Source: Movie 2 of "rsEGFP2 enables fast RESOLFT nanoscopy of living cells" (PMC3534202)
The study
The authors make a reversibly switchable green fluorescent protein, rsEGFP2, which can be turned on with 405 nm light and read out and turned off with 491 nm light. They test it as a label for RESOLFT, a point-scanning super-resolution method, in living mammalian cells.

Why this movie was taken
It tests the label on the endoplasmic reticulum (ER) with a small field of view and short frame times. A living PtK2 cell (Potorous tridactylis) expresses rsEGFP2 targeted to the ER lumen (rsEGFP2-KDEL); no other treatment is described. Single panel, one marker; the colours appear to be an intensity scale (black low, through red and yellow, to white high). 100 RESOLFT images, one every 0.5 s, at 35°C; playback is at real speed. Field 2.8 × 3.2 µm, scanned in 40 nm steps and, for the matching figure, computationally restored and interpolated to 20 nm pixels. No clock or scale bar is seen in the first and last frames.

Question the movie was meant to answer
What, if anything, happens to the shape and position of the labelled ER over the recording, and on what time scale?

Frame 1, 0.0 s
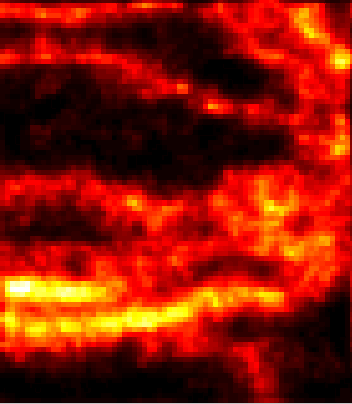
The endoplasmic reticulum (ER) is one continuous membrane enclosing a lumen where secretory and membrane proteins fold and calcium is stored. rsEGFP2-KDEL fills that lumen: the KDEL tail lets receptors retrieve escaped protein from the Golgi, so the signal maps luminal space rather than the membrane itself. In other mammalian cells, ER tubules slide and extend along microtubules, pulled by motors or by growing microtubule tips, while atlastins fuse them into three-way junctions and reticulons keep them curved. The recording asks whether this remodelling can be followed at half-second intervals on a scale of tens of nanometres.

At this moment the ER forms a connected but uneven network. Slender tubules, roughly 100–200 nm across, border elongated unlabelled spaces, which are cytosol and perhaps organelles such as mitochondria. Two strongly labelled strands run side by side about 0.3 µm apart, probably because more lumen lies within the focal volume there. Elsewhere the label merges into a broader patch with small dim gaps, which could be a dense tubular matrix, a perforated sheet or overlapping tubules. One faint tubule weakens between brighter beads; it may be narrow or dip out of focus there. Motion cannot be judged from one frame.

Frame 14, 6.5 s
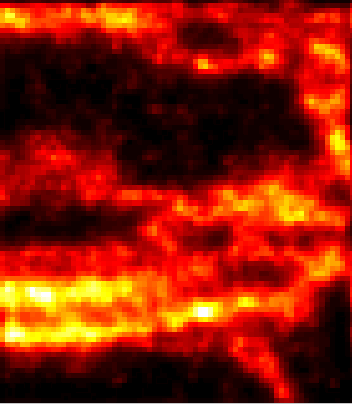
The ER is rearranging within seconds while staying connected. The slender tubule that bordered the upper cytosolic space has moved sideways by about 0.2-0.35 µm toward the neighbouring ER strand. One part of it touches that strand at 1.0 s, separates again at 1.5-2.0 s and stays joined from about 3 s, so the first contact was not yet a stable fusion. The gap between them then shrinks unevenly toward the perforated patch, leaving a loop about 0.5 µm long, and the cytosolic space on the tubule's other side enlarges. This pattern suggests a three-way junction sliding along a tubule and closing a polygon, as known from other cells (PMC11494354). Membrane tension or microtubule motors could drive it, but neither is labelled, and simple overlap would look similar to fusion.

The branch below the paired strands also changes its angle repeatedly. The pair itself persists about 0.3 µm apart, with label between the strands rising and falling, so this part is probably more constrained. The broad patch keeps reshaping around small, changing gaps, which argues against a static, solid sheet.

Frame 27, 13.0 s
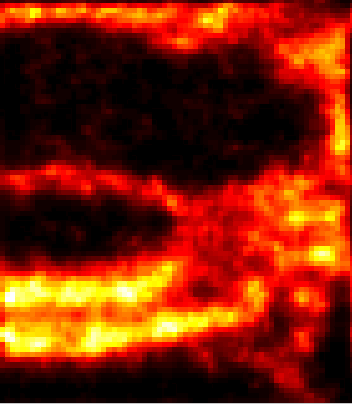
The ER completes one local rearrangement while the rest of the network keeps fluctuating. The small loop left beside the upper strand is still open at 7.5 s, is gone in the next image at 8.0 s, and does not reopen by 13.0 s. This supports ring closure by a sliding junction, though tubules lying together below the resolution limit would look the same.

The tubule bordering the middle cytosolic space alternates between a broad, faint band and a thin, arched line within about a second. It is probably undulating sideways or in depth, perhaps during the line-by-line scan, rather than repeatedly becoming a sheet. The space beneath it meanwhile widens from roughly 0.3 to 0.5 µm, as diffuse label next to the paired strands recedes. Motors, tension or a moving unlabelled organelle could contribute.

The paired strands stay in place despite changing label between them, so they still look constrained. The lower branch shifts and fades, possibly leaving focus. The perforated patch keeps changing its gaps.

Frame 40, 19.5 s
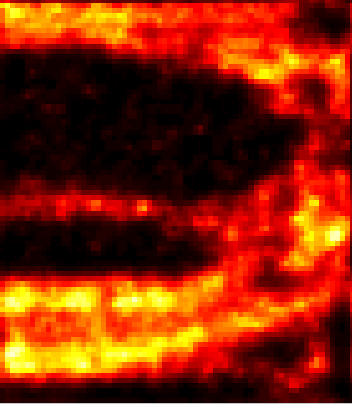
The ER tubule between the two large cytosolic spaces goes from slack to taut, as if pulled from its junction with the perforated patch. It still bows at 15-16 s, is nearly straight by 17.5 s, and ends about 0.25 µm closer to the paired strands. Its junction end has retreated about 0.3 µm into the patch, so the space beneath becomes longer and narrower, reversing its earlier widening. Whole-cell drift cannot explain this alone, because neighbouring ER moves less. Tension or a motor-pulled junction is plausible, but unproven.

The paired strands spread from roughly 0.35 to 0.45 µm apart, mainly because the outer strand moves about 0.15 µm away while its partner moves less than 0.1 µm. Luminal label still fills much of the space between them. They could be tubules with cross-links or the edges of a thin sheet.

In the patch, a gap near the ends of the pair is largest at 16-17 s, nearly fills at 18.0 s and is small again at 19.5 s. It lasts longer than most earlier gaps but keeps changing size, so it cannot by itself separate a tubular matrix from a perforated sheet.

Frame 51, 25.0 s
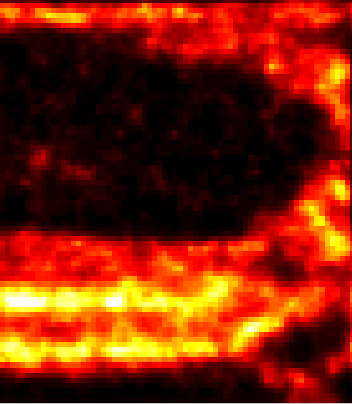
The ER removes a second cytosolic gap from its network in stages, more slowly than the first. The tubule between the two large spaces bows again, and its junction with the patch advances along the paired strands: the visible length of the lower space falls from about 1.7 µm at 20.5 s to 1.25 µm at 22.0 s. This first stage fits a sliding junction that zippers a polygon, at roughly 0.3 µm/s. The end then stalls, and by 23.0 s the ER beside the strands has broadened into the gap by about 0.15 µm along the gap, leaving only a small remnant at 24.0 s. Finally the tubule itself folds down: its outer edge moves about 0.5 µm toward the strands between 24.0 and 25.0 s, and the gap is gone. Closure is therefore partly from one end and partly from the side. Tension, motors or luminal sheet entering focus could contribute.

The result is a mottled luminal band, roughly 0.4 µm wide, beside the upper strand. It could be fused membrane or merely packed tubules. The remaining space widens from about 1.2 to 1.6 µm, so an unlabelled organelle pushing the tubule is also possible. The paired strands remain about 0.4 µm apart, still with luminal label between them.

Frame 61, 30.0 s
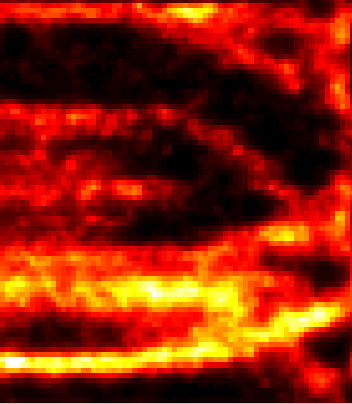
The ER now subdivides the cytosolic space that had just enlarged. Up to 26.5 s only a faint diffuse patch of luminal label lies in it. At 27.0 s a thin tubule more than 1 µm long appears in a single half-second step, already about 0.45 µm from the upper ER strand, and by 29.0 s it is a continuous arch running into the perforated patch. Nothing lay between it and the upper ER just before, so it probably enters focus from another depth rather than peeling off that strand or growing from one end. It then drifts toward the paired strands, about 0.3 µm between 27.0 and 30.0 s.

A second tubule condenses from the diffuse patch beneath it and ends blindly in the space. Its visible end advances from roughly 0.9 to 1.4 µm between 27.5 and 30.0 s, about 0.2 µm/s, which fits tip extension, though tilting into focus would look alike. Diffuse label joins the two by 30.0 s, perhaps new connections or movement during scanning.

The paired strands meanwhile begin to part: at one end they spread from about 0.45 to nearly 0.6 µm, the luminal label between them drains away, and by 29.5 s an open cytosolic gap about 0.9 µm long separates them there while they remain bridged farther along.

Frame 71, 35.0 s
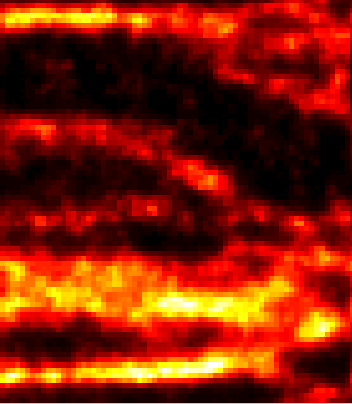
The ER briefly fills part of the newly subdivided space with luminal connections, then withdraws or moves them out of focus. Between 31.0 and 32.5 s, mottled label spans from the arched tubule to the paired strands, with a loop around a small gap at 31.5 s. By 33.5 s it has largely cleared, leaving the arch and the blind-ended tubule as separate strands. A short-lived tubular mesh or a small sheet crossing the focal plane could produce this, so the diffuse label at 30.0 s did not mark lasting connections.

The blind tubule's visible end stays between about 1.2 and 1.4 µm, so the earlier advance has stalled, and by 35.0 s the tubule is fainter. The arch's middle shifts 0.3-0.4 µm toward the paired strands, most of it in the last half second, while the strands move only about 0.1 µm; collective drift therefore explains only part. Tension or a neighbouring organelle may supply the rest.

At the far end of the space, the thin ER wall that linked the upper ER to the perforated patch is still visible at 32.5 s and gone by 33.5 s, so the two are no longer joined within the field. It may have broken or slid out of view. The gap between the paired strands stays open, reaching about 1.1 µm at 35.0 s.

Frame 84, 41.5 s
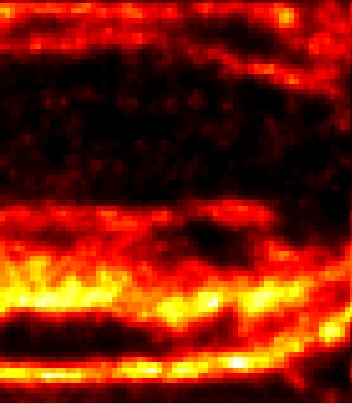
The ER undoes most of its recent subdivision, folding the arched tubule back toward the paired strands. At 36.0 s the arch and blind-ended tubule give way to a mottled luminal patch about 1 µm across, a small sheet or tubular mesh, or tubules moving during the scan. By 37.0 s the patch has collapsed into a margin over two small gaps, and by 38.0 s the ER margin lies up to about 0.7 µm from the arch's 35.0 s position. Part of it bulges back roughly 0.3 µm at 39.5 s, then settles again, suggesting a flexible, tethered margin rather than one-way pulling.

The upper ER and lower paired strand move much less, so drift cannot explain this. Tension or a shifting organelle could. Luminal label joins the collapsed ER to the strands at 40.0-41.5 s, by fusion or close packing, but one cytosolic gap persists, so closure is incomplete. The gap between the paired strands themselves lengthens from about 1.1 to 1.35 µm, so the pair is opening along its length.

The upper ER also resolves into two strands. They are already parted near its far end at 38.0 s, and by 41.5 s the split extends along the whole upper ER, about 0.3 µm wide at one end and 0.4-0.5 µm at the other, through separation or a change in depth.

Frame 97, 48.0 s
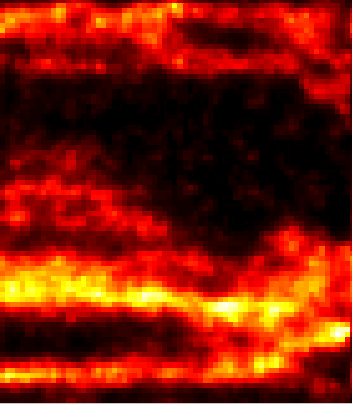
The collapsed ER margin separates from the paired strands at one end, then closes against them at the other. By 42.5 s a cytosolic gap at least 1 µm long and about 0.4 µm wide has opened beneath the margin, although the margin itself has moved only about 0.1 µm. The gap therefore appears mainly because the luminal label that had filled it clears, within about a second. A thin sheet or mesh may have withdrawn or left focus; tubules that were only closely packed would also part this easily.

A luminal bridge separates this gap from the older one. From 45.0 s the margin over the new gap bows outward about 0.2 µm and becomes mottled, while at the other end it drops about 0.4 µm toward the strands and the older gap is essentially gone by 47.5 s, leaving a notch in the ER edge. These opposite movements lie less than 2 µm apart, so drift cannot explain them. The bridge may be a junction shifting along the strand, redistributing tubule length, although tilting out of focus could contribute.

The upper strands stay separate in most images, about 0.35-0.45 µm apart, making a brief focus change less likely. The gap between the paired strands, now free of label, has lengthened to about 1.6 µm, while denser, fluctuating luminal bridges still hold their converging end.

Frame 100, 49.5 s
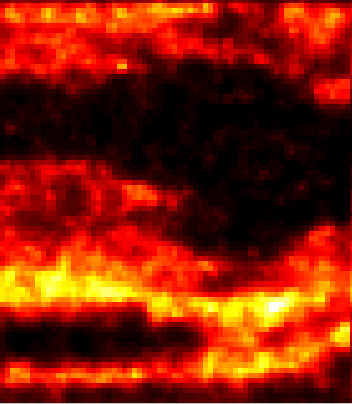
The ER margin, already broad and mottled, is a small mesh by the last image, and the cytosolic gap beneath it is partly refilled. At 48.5 s the margin still arches over a narrow, dim gap about 0.3 µm wide. At 49.0 s faint luminal label nearly fills the gap near the field edge, and at 49.5 s label rising from the upper paired strand covers other parts of it while a thin dim strip remains. Within the margin, thin luminal walls now surround a hole 0.2-0.3 µm across, consistent with a tubular matrix or a perforated sheet. One hole seen for one frame cannot decide, and movement during scanning could distort it.

A bright knob at the margin's end lifts about 0.2 µm into the cytosol, while the ER spur across the notch shifts about 0.3 µm away from it. These separate movements argue against drift.

The paired strands persist, open along about 1.6 µm and bridged at the same end. Over the whole recording, the ER keeps its longest strands while tubules, gaps and bridges rearrange within 0.5 to several seconds, and the pair itself opens over tens of seconds; the driving force remains unseen.

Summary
The ER is a continuous membrane network. rsEGFP2-KDEL fills its lumen, so the movie reports luminal space and leaves membrane, motors and microtubules unseen. Over 49.5 s the ER repeatedly rearranged around a few long-lived strands. Early on, a tubule moved toward the upper ER strand, and the small loop left between them was gone by 8.0 s. A second cytosolic gap shortened from one end at 20.5-22.0 s, then was filled from the side and closed by 25.0 s. The enlarged space was then subdivided by an arched tubule (first seen at 27.0 s) and briefly by luminal mesh (31.0-32.5 s). The ER wall at the far end of that space left view by 33.5 s. By 38.0 s the arch had collapsed toward the paired strands. A gap reopened beneath it by 42.5 s as luminal label cleared, and the margin became a mesh by 49.5 s. One change was slow and lasting: the paired strands parted at one end from about 0.3 to 0.6-0.7 µm, the label between them disappeared, and the open gap lengthened from about 0.9 µm (29.5 s) to 1.6 µm (from about 42 s), while luminal bridges remained farther along. Membrane tension, microtubule-based pulling or neighbouring organelles could drive this; none was tested.

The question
The movie answers this clearly for this field: the ER changes shape and position continually, while its longest strands persist. Local label and tubule curvature change between successive 0.5 s frames. Shifts of 0.2-0.7 µm and opening or closing of gaps take about 0.5 to several seconds; parting of the paired strands takes tens of seconds. The clearest evidence is loop loss between 7.5 and 8.0 s, gap closure at 20.5-25.0 s, the arch's appearance between 26.5 and 27.0 s and its collapse at 35.0-38.0 s. Neighbouring parts move differently, so drift cannot explain it all. The answer is only partial for true fusion, motion in depth and events faster than a frame; the arch's sudden appearance is probably motion in depth. One cell, without a light-exposure control, cannot show how typical this is.

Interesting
1. The paired strands open progressively from one end while staying bridged at the other. They may be cross-linked tubules or edges of a sheet in which a hole opens; in COS-7 cells, thin sheets give weaker luminal signal than tubules (PMC6314542), which would fit dimmer label between two bright edges. Parting is certain; its structure is not. Fast volumetric super-resolution imaging with luminal and membrane markers, or correlative electron tomography, could distinguish them.

2. Cytosolic gaps close partly from one end, and tubules alternate between slack and taut. This suggests sliding junctions; I am moderately confident. Tension-driven sliding is known to close ER loops in other cells, but one estimate of junction mobility in COS-7 cells is about 0.03 µm/s (PMC11494354), whereas the gap's end here advanced at about 0.3 µm/s. Motors or a moving organelle may therefore add force, although cell types differ. Imaging atlastin or lunapark with microtubules, then acutely depolymerising microtubules, would separate motor-dependent from tension-driven changes. A luminal photobleaching test could show whether joined tubules share a lumen.

3. Large unlabelled spaces keep smooth, rounded borders while the ER around them moves. A mitochondrion or other organelle might occupy them and push the tubules; this is a guess. Two-colour imaging with mitochondrial and endosomal markers would show whether organelle movement precedes ER movement.

